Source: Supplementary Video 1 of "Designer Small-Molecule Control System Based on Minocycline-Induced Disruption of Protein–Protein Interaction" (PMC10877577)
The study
The authors build a small-molecule control system for engineered cells from two parts: aMinoC1, a single-domain antibody raised against the antibiotic minocycline, and GWARA, a short cyclic peptide selected to bind aMinoC1. They test the pair in several cell engineering applications.

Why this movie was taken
It tests the pair displayed on the surfaces of two cell populations. SupT1 cells, a line that grows in suspension, were transduced to carry either membrane-bound GWARA together with mCherry (red) or membrane-bound aMinoC1 together with eGFP (green). The colours mark which population a cell belongs to; yellow is where red and green overlap. The two populations were mixed and imaged in an IncuCyte live-cell imager; fluorescence is laid over a grey transmitted-light image. Two panels: left, 0 µM minocycline; right, 10 µM minocycline. A clock at the bottom right of each panel runs from 0d 0h 0m to 1d 0h 0m (24 h). The frame interval and scale are not stated.

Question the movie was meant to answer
How are the two cell populations arranged over time in coculture, and does minocycline make a difference?

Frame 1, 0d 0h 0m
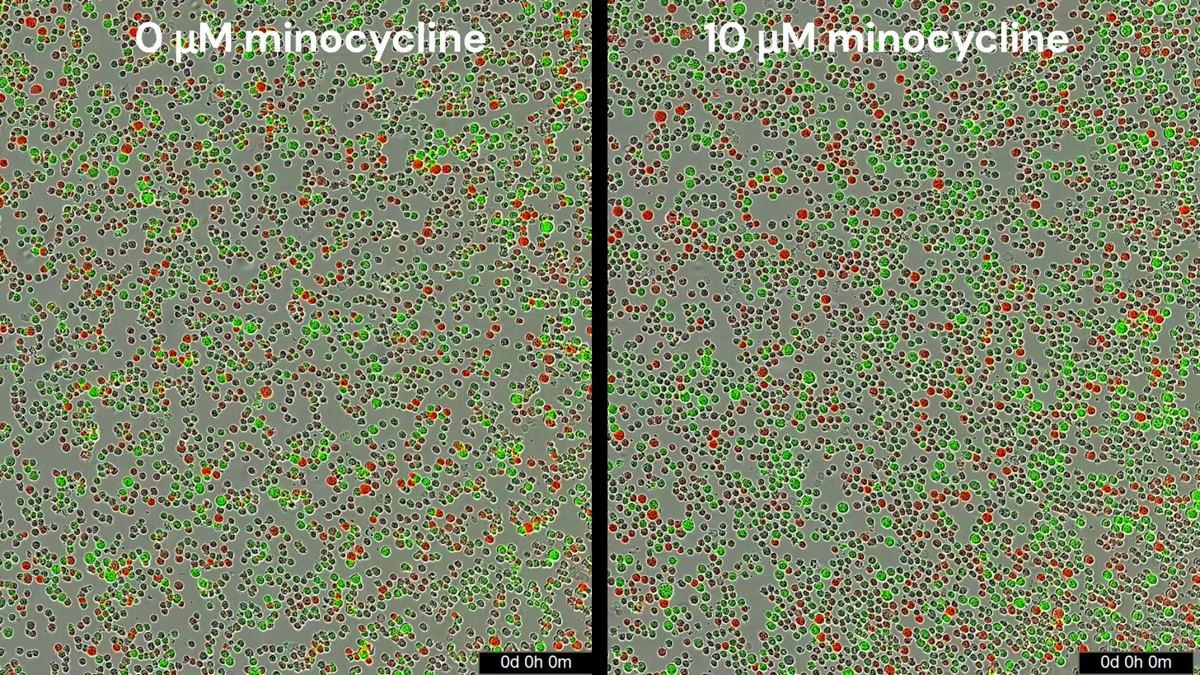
SupT1 cells are human T-lymphoblast cells that normally grow in suspension and settle loosely on the well floor, rolling and drifting rather than gripping it. Here each population carries half of an artificial adhesion pair: GWARA on the mCherry cells and aMinoC1 on the eGFP cells. When unlike cells collide, many weak peptide-antibody bonds across the contact could add up to a lasting attachment, whereas like cells should gain none. Since aMinoC1 was raised against minocycline and GWARA was selected to bind aMinoC1, the drug probably competes for the same pocket, so 10 µM should keep the cells apart. The movie tests that over 24 h.

At the start, both cultures are a mixed layer of mostly rounded cells, with no large aggregates. Without drug, the cells already lie in short chains and small groups separated by bare floor, and several groups join mCherry and eGFP cells, with overlapping signal at some contacts. This may be early binding between mixing and the first image, though chance settling also creates neighbours. With minocycline, the cells are more evenly spread, but also more crowded, so contact alone is a poor comparison. Reporter brightness varies widely from cell to cell, hinting that receptor levels may vary too.

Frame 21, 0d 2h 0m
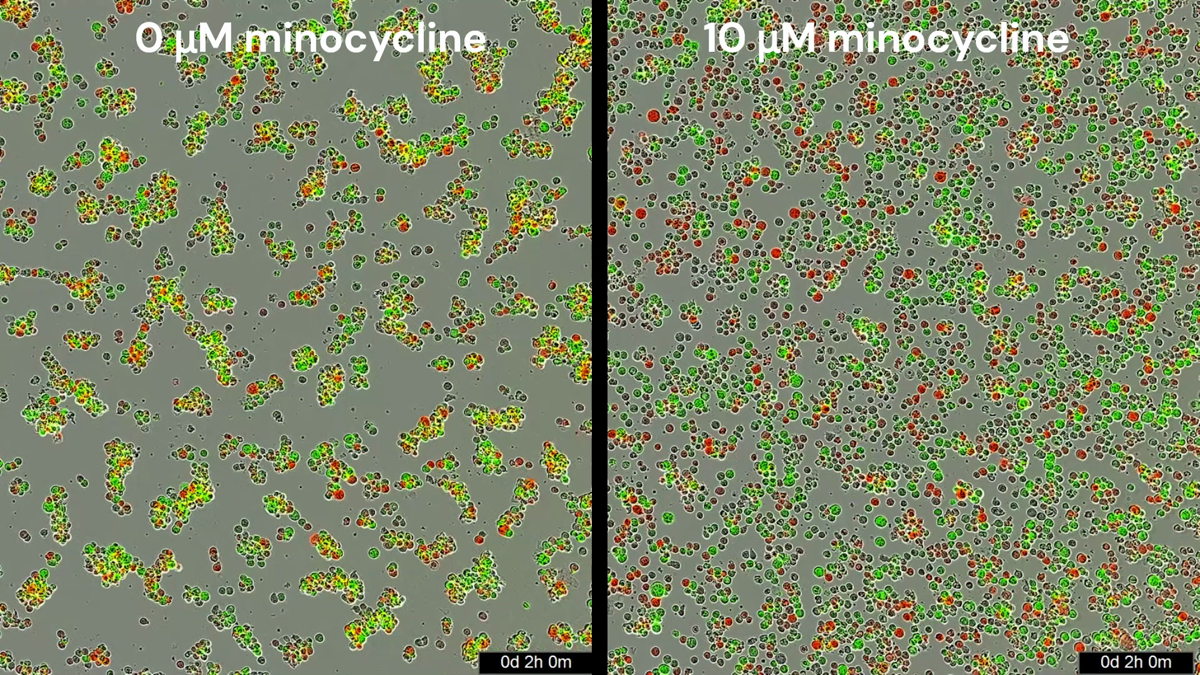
Without minocycline, the two populations have glued themselves into mixed aggregates within two hours. Nearly all the cells now sit in compact, often elongated or branched clumps with bare floor between them, and few remain single. That is far too fast for division, so cells already present must have met and stayed together. Each clump contains both mCherry and eGFP cells, as expected if GWARA-aMinoC1 bonds bridge unlike neighbours. The widespread overlapping signal probably comes from cells piling on one another, not from fusion. The branched outlines suggest that small groups stick where they collide and rearrange little afterward.

With 10 µM minocycline, most cells remain dispersed despite being more crowded, so density cannot explain the difference; this supports the drug blocking the antibody pocket. Some small, loose clusters have formed there too, including mixed ones, perhaps from incomplete blocking or ordinary SupT1 clumping.

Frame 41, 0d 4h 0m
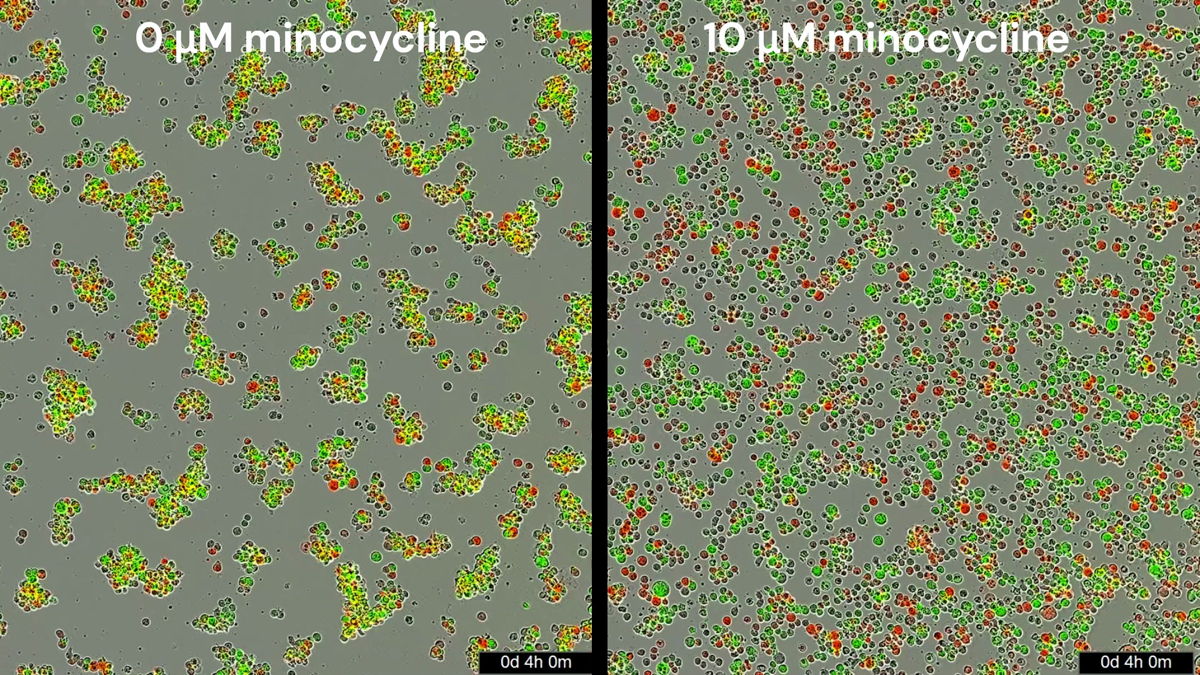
The aggregates without minocycline are now growing mainly by merging with each other. Two neighbouring clumps near the bottom appear to have joined into one upright mass, and the field holds fewer, larger clumps with wider bare floor between them. Any mixed clump probably displays both free GWARA and free aMinoC1 on its outer cells, so two clumps that touch can bond wherever they meet. Single cells are already scarce, so further growth depends on whole clumps drifting or being pulled together by motile cells.

Some clumps also tighten: a loose, branched one near the left edge is now a compact mass. This revises my earlier view that they rearrange little; bonds probably break and re-form as cells gain more unlike neighbours. Other clumps keep their branches.

With minocycline, the population remains largely dispersed, with only slightly more small clusters. Several bright mCherry cells have hardly moved, so limited movement may also contribute, but many cells touch without gathering, consistent with continued blocking.

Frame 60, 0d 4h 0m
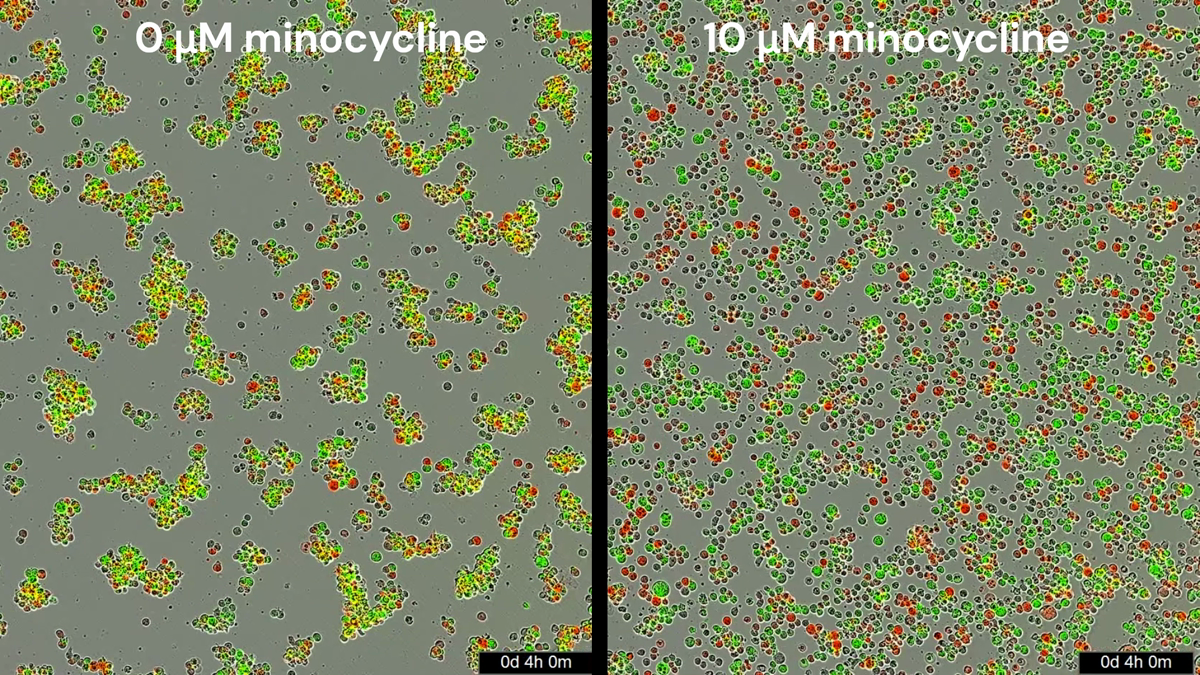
Neither culture has moved on: the clock still reads 4 h and every clump and cell holds its place, so this is the same time point shown again. The stillness therefore says nothing about how stable the aggregates are or how well the block by minocycline lasts.

The held view does help with the small clusters in minocycline. Some consist mostly of eGFP cells, such as the curved group in the upper part of that culture, with few obvious mCherry partners. GWARA-aMinoC1 bonds should not join eGFP cells to each other, so chance crowding or ordinary SupT1 clumping probably explains these better than incomplete blocking, although dim mCherry cells could be hidden among them. Without the drug, the clumps are both denser and thoroughly mixed, as expected for adhesion between unlike cells.

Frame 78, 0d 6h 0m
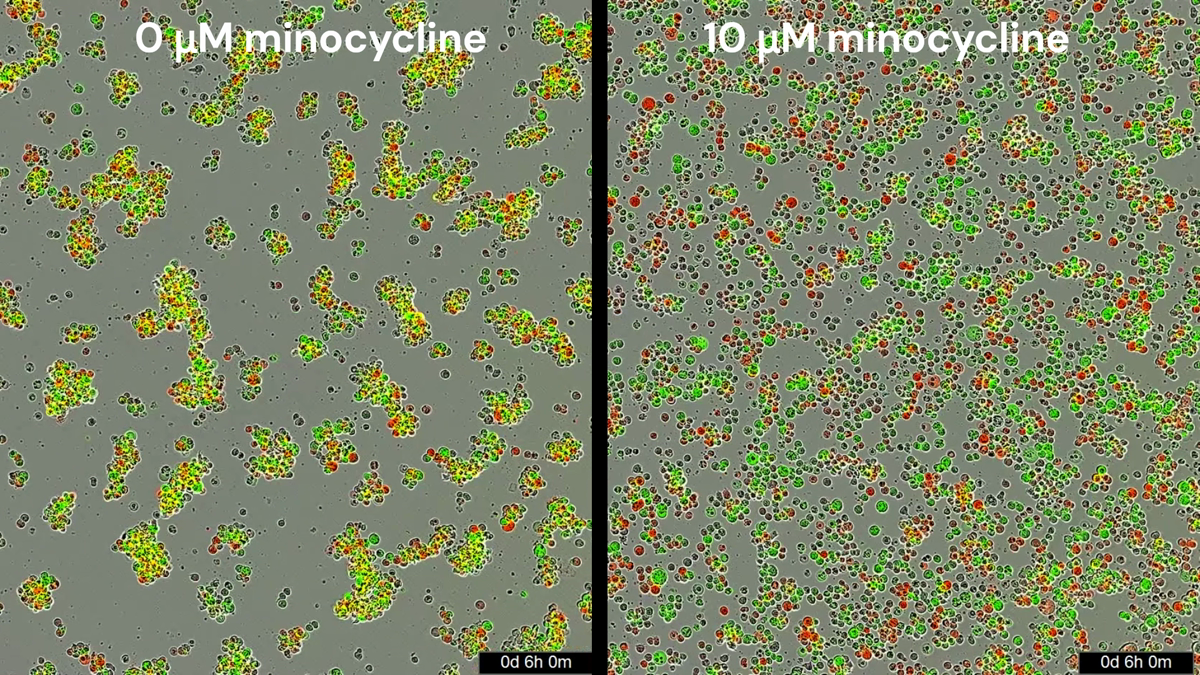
Without minocycline, the aggregates keep fusing and tightening, but their bonds can also give way. The long clump left of centre has gained a small mixed group at its lower end, and two neighbours near the middle have joined end to end. Several loose, lobed clumps have become compact, which would bring more GWARA cells against aMinoC1 cells. Nearby, the sideways arm of a branched clump appears to have come away and now stands upright as a separate group, still elongated rather than rounded. A thin arm has few cell contacts across its neck, so pulling by motile or contracting cells could plausibly break it, although the two-hour gap hides how it separated.

With 10 µM minocycline, the cells still form a dispersed layer, with somewhat clearer loose strings and gaps. Many cells have changed neighbours, so limited movement now seems a weaker explanation for their failure to aggregate. Those cells meet without building dense mixed masses, which still fits a blocked antibody pocket.

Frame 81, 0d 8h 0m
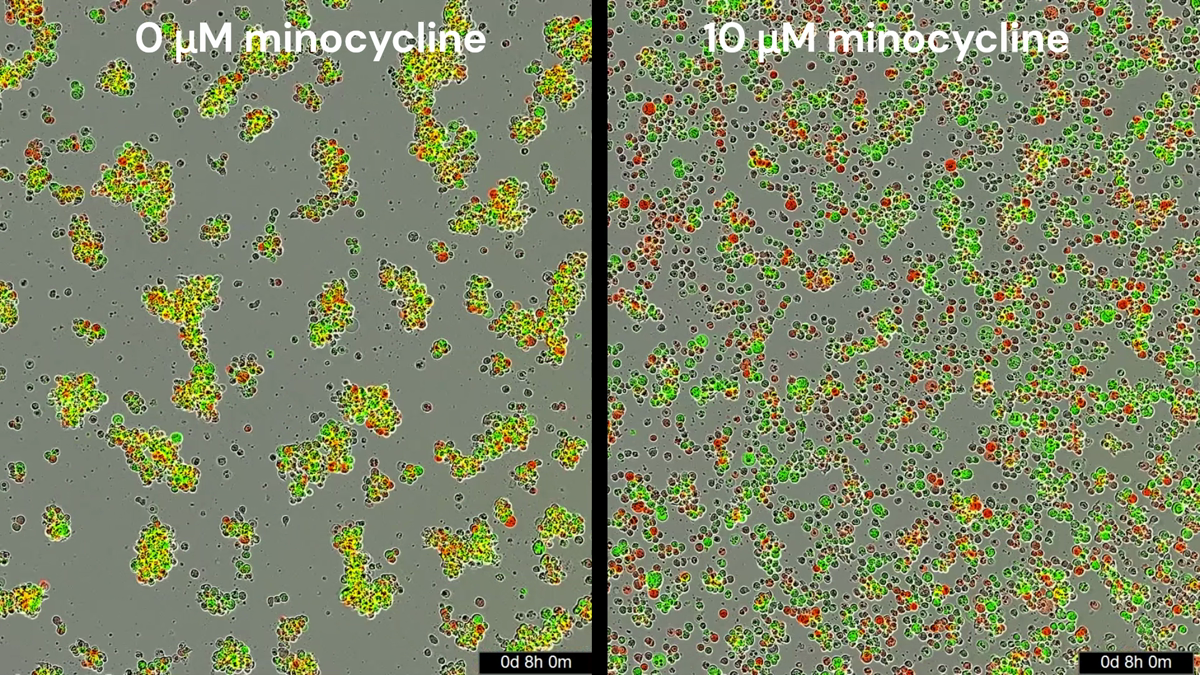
Without minocycline, the mixed clumps now behave rather like a very viscous liquid, fusing on contact and slowly rounding up. Near the middle, a loose chain and the small eGFP-rich clump beside it have become one compact oval. Below, two neighbouring masses have joined, while an elongated clump has shortened and thickened. Cells probably keep swapping partners, and each added GWARA-aMinoC1 contact favours a tighter shape; their own motility or cortical tension may supply the pull. Breakage is not final either: the arm that had come away by 6 h has joined its former clump again, side against side around a small gap, so both surfaces probably still carried usable partners.

Rounding is slow and incomplete. The long clump left of centre still hangs together by a narrow neck, so thin bridges need not break as the arm at 6 h seemed to. Near the bottom, though, a side arm has drawn into the clump on its right, leaving a clear gap on the other side.

With 10 µM minocycline, the cells gather into slightly clearer strings and small clusters, some mixed, but build no comparable masses. The block still holds at 8 h, while weak residual binding or ordinary SupT1 clumping could explain this coarsening.

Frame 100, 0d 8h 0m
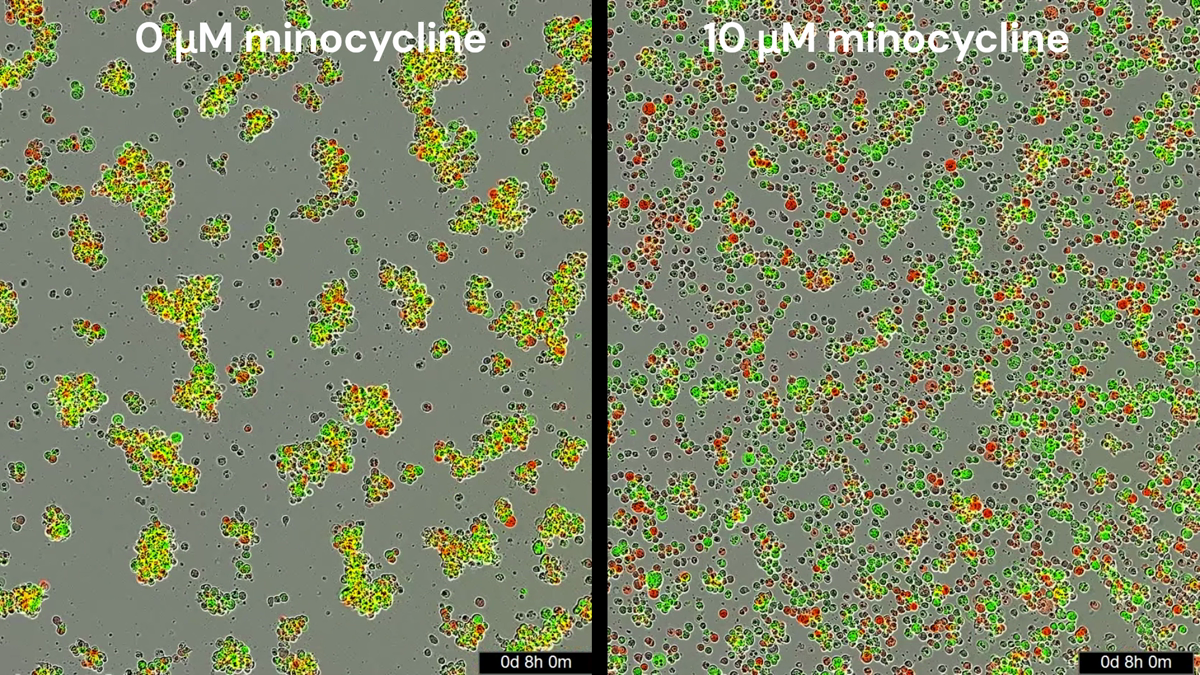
Neither culture has moved on: the clock still reads 8 h and the cells hold their places, so this is the same time point and says nothing about how long the bonds or the block last.

The held view does show which cells lag behind. Without minocycline, several of the small groups still outside the large mixed clumps, such as the one low in the left half of that culture, are made largely of cells dim in both reporters. If reporter brightness roughly follows receptor level, these cells may carry too little GWARA or aMinoC1 to hold a partner firmly, although they may simply not have met a larger clump yet.

With 10 µM minocycline, some loose groups are dominated by one population: an eGFP-rich string in the upper part and an mCherry-rich patch near the left edge. GWARA-aMinoC1 bonds should not favour such like-with-like grouping, so ordinary SupT1 clumping or chance crowding probably contributes.

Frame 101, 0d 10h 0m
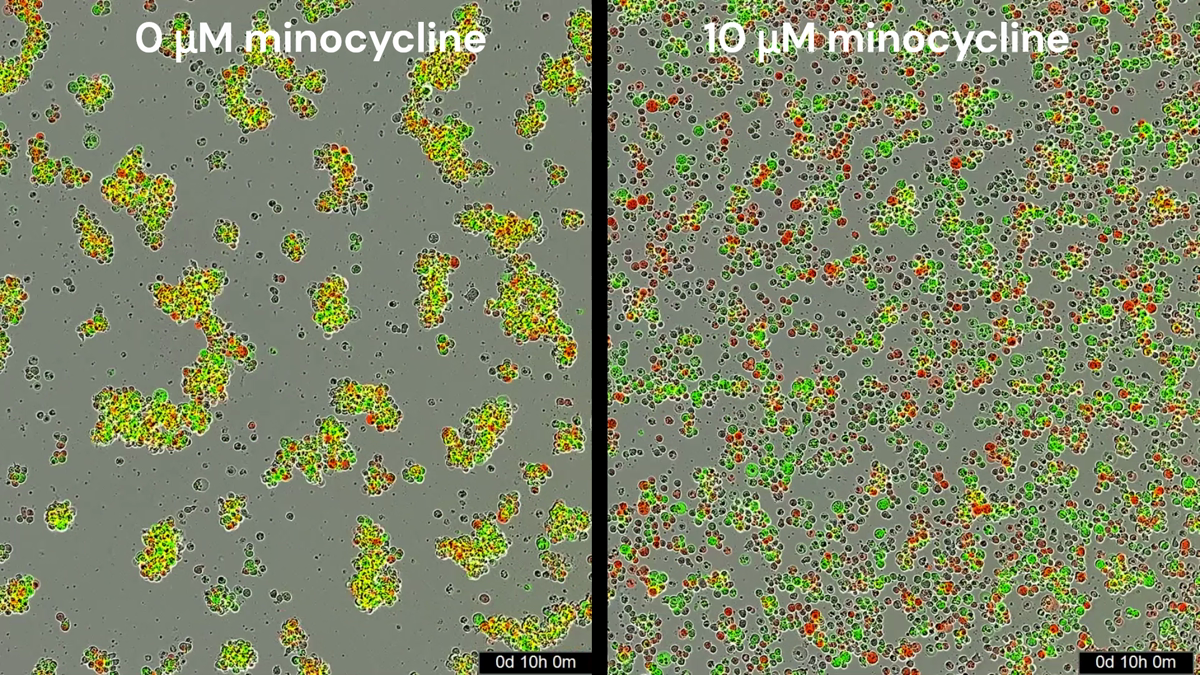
Without minocycline, growth is now mostly whole clumps joining whole clumps. Left of centre, two large mixed clumps have moved together and fused, and the combined mass now touches the lower end of the long, narrow-necked clump. A small group has also docked at that neck, linking four formerly separate groups. Neighbouring clumps shifted much less, so local pulling or crawling by cells is more likely than a general current. The docked group is mostly dim but carries one large, bright mCherry cell. If brightness follows receptor level, a single GWARA-rich cell could anchor its dimmer companions; the docking does not show that dim cells bind well by themselves.

Compaction is uneven. The bent clump near the bottom has thickened into an upright mass, but one near the centre has spread a side arm and remains separate from its close neighbour. Nearness alone is not enough, and the liquid comparison holds only loosely.

With 10 µM minocycline, cells keep exchanging neighbours within loose strings and small clusters without building comparable masses, so the block persists at 10 h.

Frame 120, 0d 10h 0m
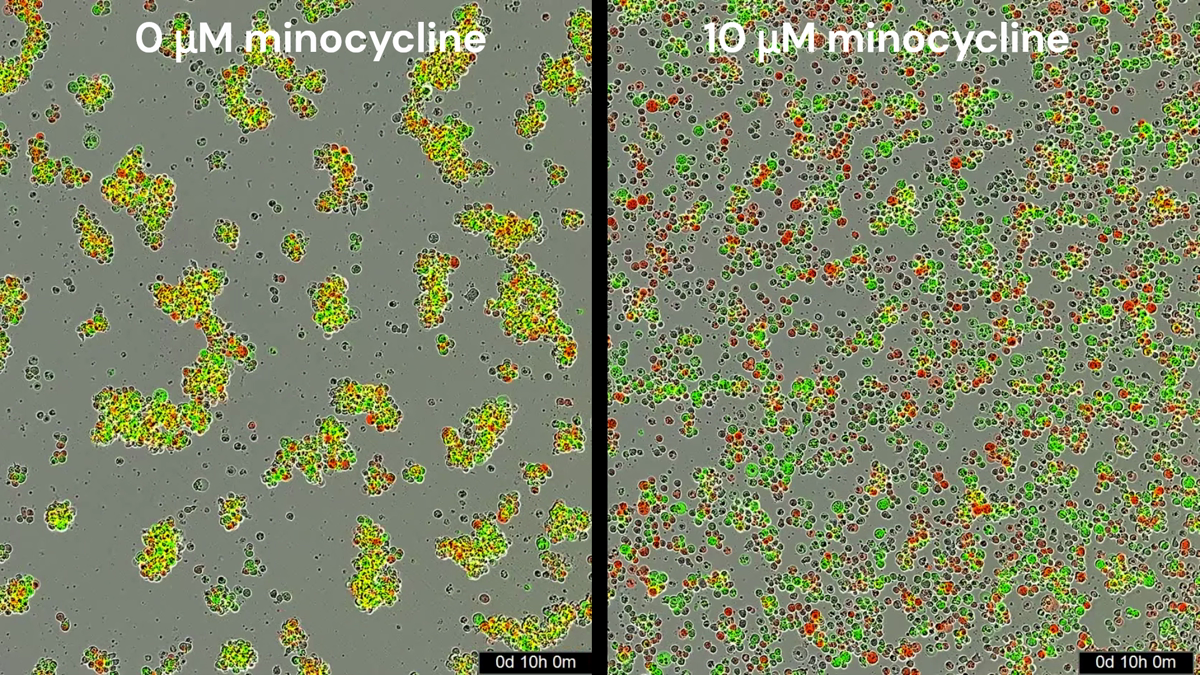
Neither culture has moved on: the clock still reads 10 h and every cell and clump holds its place, so this is the same time point and does not test how long the bonds or the block last.

The held view does show how the cells are arranged inside the clumps. Without minocycline, mCherry and eGFP cells are finely intermixed through most large masses, with no large single-population domains, even after hours of fusion. Adhesion between unlike cells should favour this, because each cell gains bonds only from the other population; in other systems, stronger like-with-like adhesion tends to sort cells apart. Stacked cells blur the pattern, so an exact alternation cannot be read.

With 10 µM minocycline, many mCherry and eGFP cells sit side by side in a loose layer, so contact between partners is available but rarely becomes a dense clump.

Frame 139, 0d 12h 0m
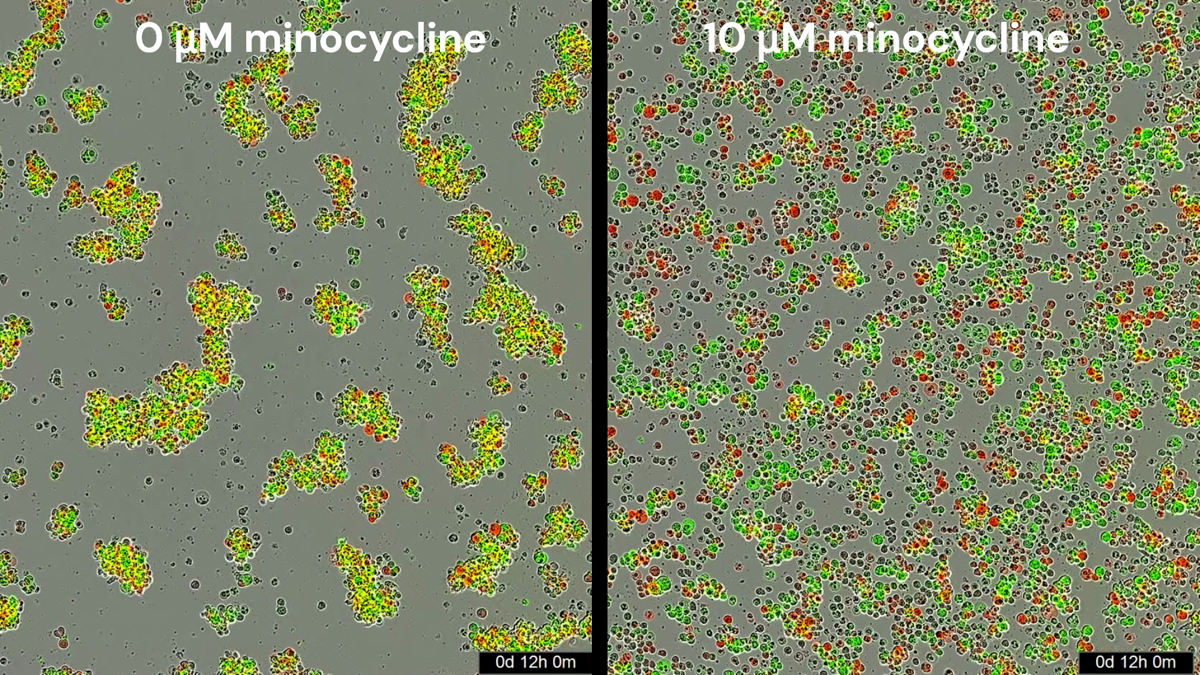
Without minocycline, the mixed clumps keep fusing, and fusion is outpacing reshaping. Left of centre, the lower half of the long clump has sunk into the large mass it was touching, so touching has become a broad junction. Its upper lobe has rounded up, yet a column a few cells wide still joins the two. A neck this durable suggests that enough GWARA-aMinoC1 bonds can bear the pull from both ends. In the upper left, a separate elongated clump has docked onto a larger neighbour, while a loose chain beside it appears to have split into two groups, one of which now touches the larger clump.

The column right of centre is longer and looser, partly because a small eGFP-rich group seems to have docked at its lower end. Its body has also loosened, so compaction is not one-way; motile cells probably stretch clumps while bonds break and re-form.

With 10 µM minocycline, a few small mixed clusters look tighter, but most cells remain dispersed. The block shows no clear sign of fading halfway through. Division adds to local crowding: in the upper left of that culture, two large eGFP cells that lay side by side at 8 h are now four smaller ones of similar brightness, so at least some cells divide in the drug.

